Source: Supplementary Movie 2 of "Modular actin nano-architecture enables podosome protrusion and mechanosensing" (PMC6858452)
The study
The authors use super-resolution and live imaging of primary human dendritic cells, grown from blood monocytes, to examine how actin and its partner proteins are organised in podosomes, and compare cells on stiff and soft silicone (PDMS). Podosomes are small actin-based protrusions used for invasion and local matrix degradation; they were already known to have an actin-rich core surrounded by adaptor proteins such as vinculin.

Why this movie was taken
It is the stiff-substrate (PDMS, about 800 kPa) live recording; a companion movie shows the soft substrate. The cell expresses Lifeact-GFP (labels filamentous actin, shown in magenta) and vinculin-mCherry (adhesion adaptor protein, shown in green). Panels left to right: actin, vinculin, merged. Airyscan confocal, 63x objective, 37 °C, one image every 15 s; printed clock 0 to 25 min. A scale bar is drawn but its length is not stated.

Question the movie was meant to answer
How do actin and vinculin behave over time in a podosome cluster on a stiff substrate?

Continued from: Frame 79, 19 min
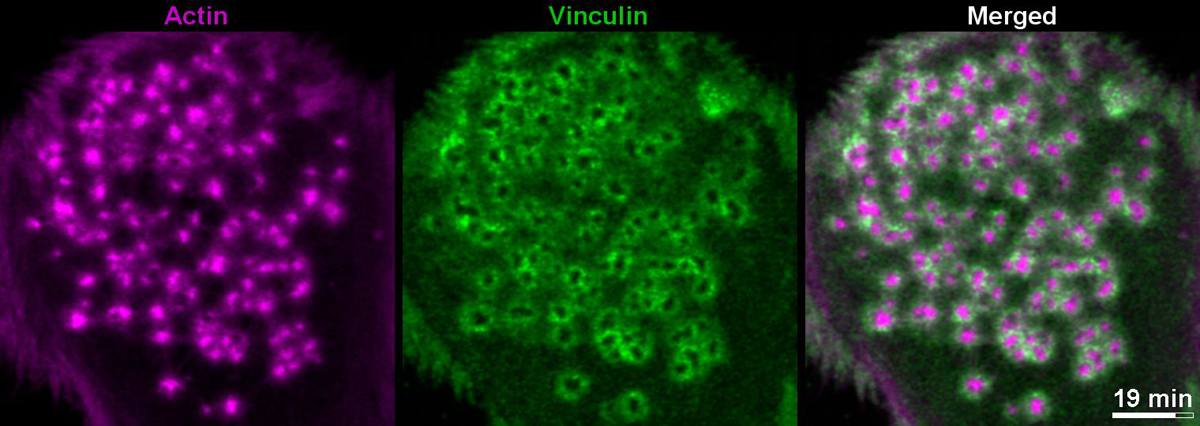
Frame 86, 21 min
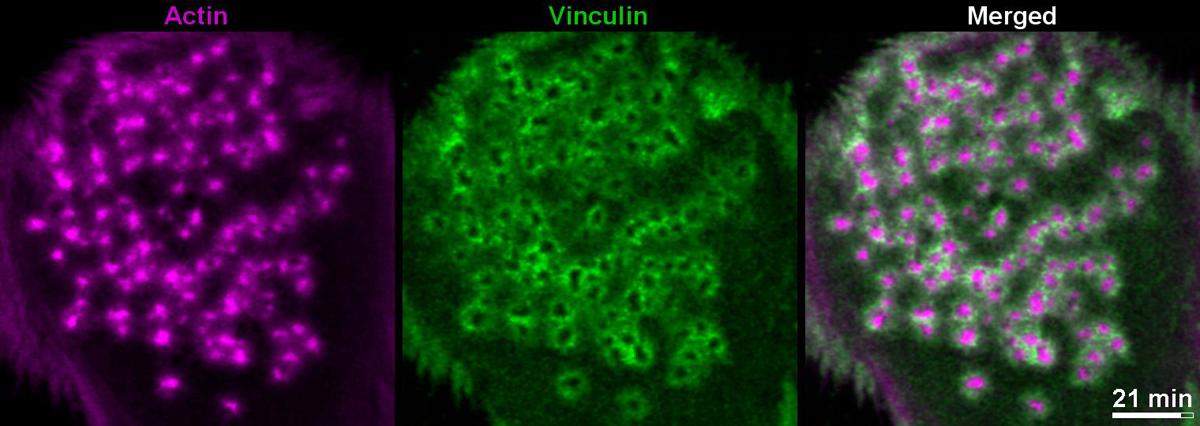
The cluster is reorganising around its sparse central gap, clearing podosomes along the gap's upper border while packing a continuous band of them along the lower right. There, scattered spots and weak actin become a diagonal chain of cores reaching toward the right-edge podosomes, and vinculin forms shared walls along the chain. This is consistent with nucleation along the connecting actin network, with neighbours sharing load, though that is inferred.

In the upper interior, the brightest core persists for about 45 seconds, then shrinks and fragments into haze without first showing a clear hollow, so hollowing is not the only route to loss. Nearby, weak spots condense into a short row. Inside the gap, a small core lengthens and brightens as its vinculin ring clears, while one on the upper border dwindles.

Below the cluster, the isolated podosome keeps its core and ring as its neighbour's core shrinks and its ring blurs, favouring locally controlled cycles over a shared rhythm.

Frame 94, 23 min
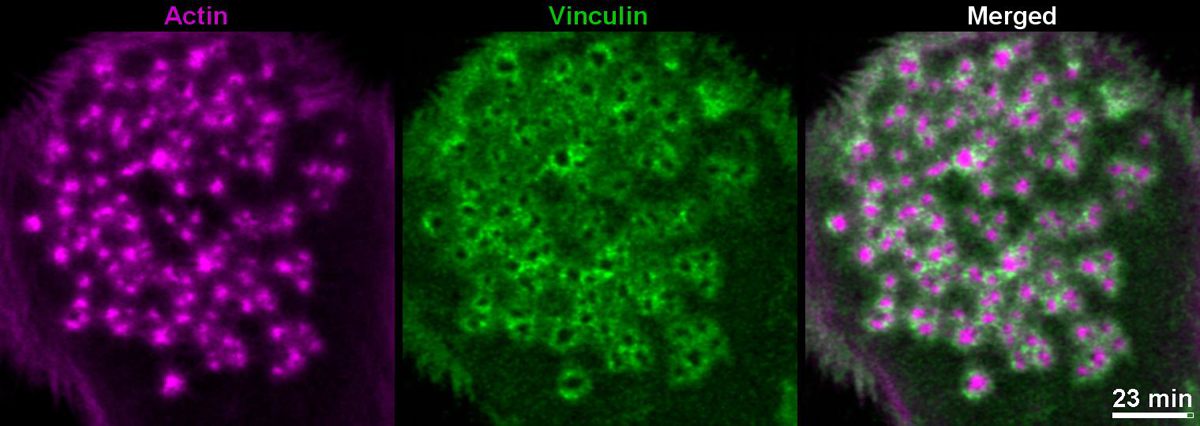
The cluster reverses much of its last rearrangement, rebuilding at the gap's upper border while the band along its lower right comes apart. At the upper border, a small core grows within about a minute into one of the brightest here, and vinculin closes around it as a dense ring, again consistent with rising push and ring load. An elongated actin strand joins its left side; this could be merging small cores or a connecting bundle.

The diagonal chain loosens into small spots and haze as its shared vinculin walls fade, so any support from neighbours was brief. Only a core at its lower-left end condenses strongly. The lengthened core in the gap fragments, leaving small spots.

Below the cluster, the isolated podosome enlarges inside a thicker ring while its neighbour loses core and ring together within about 45 seconds. Persistence at these sites is therefore not guaranteed: a fluctuation can end in complete loss, at least for now.

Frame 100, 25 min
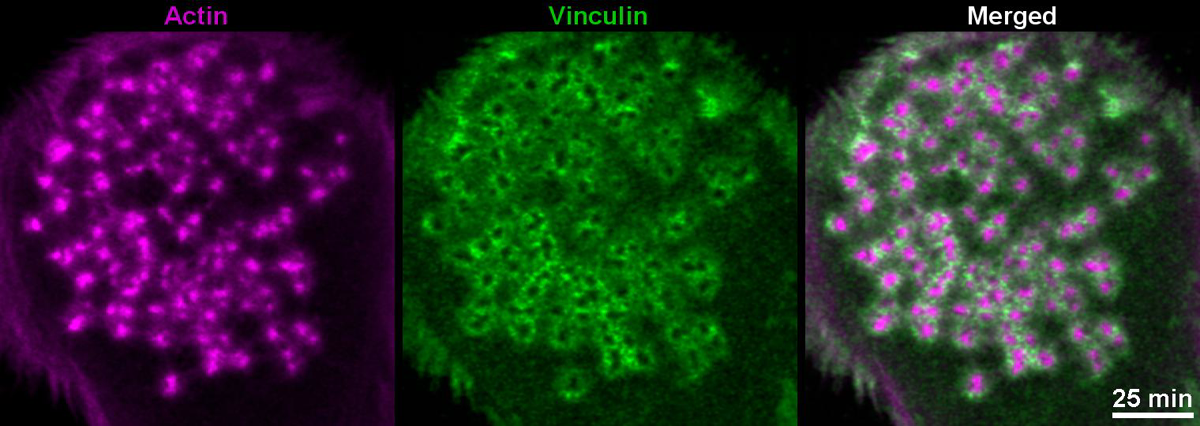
The cluster ends the recording still rebuilding its podosomes on a territory that has only partly held. At the gap's upper border, the large core that had just grown stays bright for about half a minute while its dense vinculin ring already thins, then opens into a small actin ring around a dim centre and loosens into weak spots. The ring therefore starts to unload before the core opens, which suggests that falling adhesion or tension may accompany, or even prompt, core collapse rather than simply follow it. The strong core below the gap also fragments.

Left of the gap, diffuse actin condenses over about a minute into a curved row of closely spaced cores, and vinculin builds shared walls along it. The arc sharpens in place rather than travelling, which favours local nucleation, perhaps along connecting filaments. A core near the left margin enlarges, and weak spots on the right become a distinct row.

Below the cluster, the isolated podosome shrinks and its ring blurs again. Across 25 minutes, core and ring mostly rise and fall together, within a frame or two, as reported for other dendritic-cell podosomes (PMC10202956). After the early interior-wide dip, these cycles run locally without an obvious cluster-wide rhythm. The lower right flank stays empty while lobes at the lower edge have crept outward.

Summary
This dendritic cell grips stiff PDMS through a podosome cluster that lasts 25 minutes while its units are continually rebuilt. From other work, a branched-actin core pushes on the membrane, an integrin-linked vinculin ring anchors it, and myosin-bearing actin filaments connect neighbours (PMC5062568). At 0 min, cores of mixed sizes sit in vinculin-lined holes. Around 1–2 min interior cores and rings weaken while the left cell margin gains actin and vinculin; by 3–5 min the interior recovers, and vinculin forms sharper rings and shared walls. From 7 min, local gains and losses coexist. A large core typically builds over about a minute and a half, falls by half in about one minute, and stays above half its peak for about three. It then splits, hollows or disperses, while diffuse actin condenses into new cores. Lower-left cores enlarge within thick vinculin walls at 13 min, upper-left ones at 18 min, and both groups later loosen. The cluster's lower right flank empties between 14 and 19 min and is not rebuilt, while lobes at the lower edge extend. The group below the cluster dwindles after 17 min, leaving one podosome there by 25 min.

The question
On this stiff substrate, actin cores and vinculin rings are dynamic but locally coupled: they assemble, fluctuate, merge or split, and disappear over tens of seconds to minutes while the cluster endures. Their signals correlate best with no delay beyond one 15 s frame, in line with in-phase core and ring oscillations reported in dendritic cells (PMC10202956). Compare 0, 7, 13, 18 and 25 min for turnover within a lasting cluster, and 23–25 min for a large core and dense ring rising together, with the ring declining first. Long-lived cores show little synchrony with their neighbours after the early dip, so connecting filaments do not impose one common rhythm. Force is not measured, so ring load remains an inference. In the companion soft-substrate movie rings are more separate and follow their cores more tightly, but with one cell on each substrate a stiffness effect is only suggested.

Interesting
First, the isolated podosome below the cluster occupies nearly the same site throughout. It begins as a complete podosome, fades to a faint core in vinculin haze by 3–4 min, recovers core and ring together, and then fluctuates repeatedly. A lasting adhesion scaffold may permit rebuilding. Site persistence is well supported; the scaffold is speculative. Imaging integrin or talin alongside actin, with photobleaching recovery, could test it.

Second, some large cores open into an actin ring around a dim centre before dispersing (10, 19 and 25 min). This followed about one in ten large-core peaks and rarely came before a peak, so it belongs to disassembly, but most cores are lost without it. Severing of older central actin is possible; splitting would look similar. Faster volumetric imaging with Arp2/3 and cofilin markers, plus acute inhibition, could separate these.

Third, around large cores the vinculin ring tends to weaken about 15 s before the core does, as at 13 and 24 min. A release of ring tension might help trigger core collapse, rather than result from it. At the retreating right flank (15 min), by contrast, a ring outlasts its core by about half a minute. The average lead is close to one frame and spreading core fragments could contribute, so confidence is moderate; faster imaging with a vinculin tension sensor would test it.

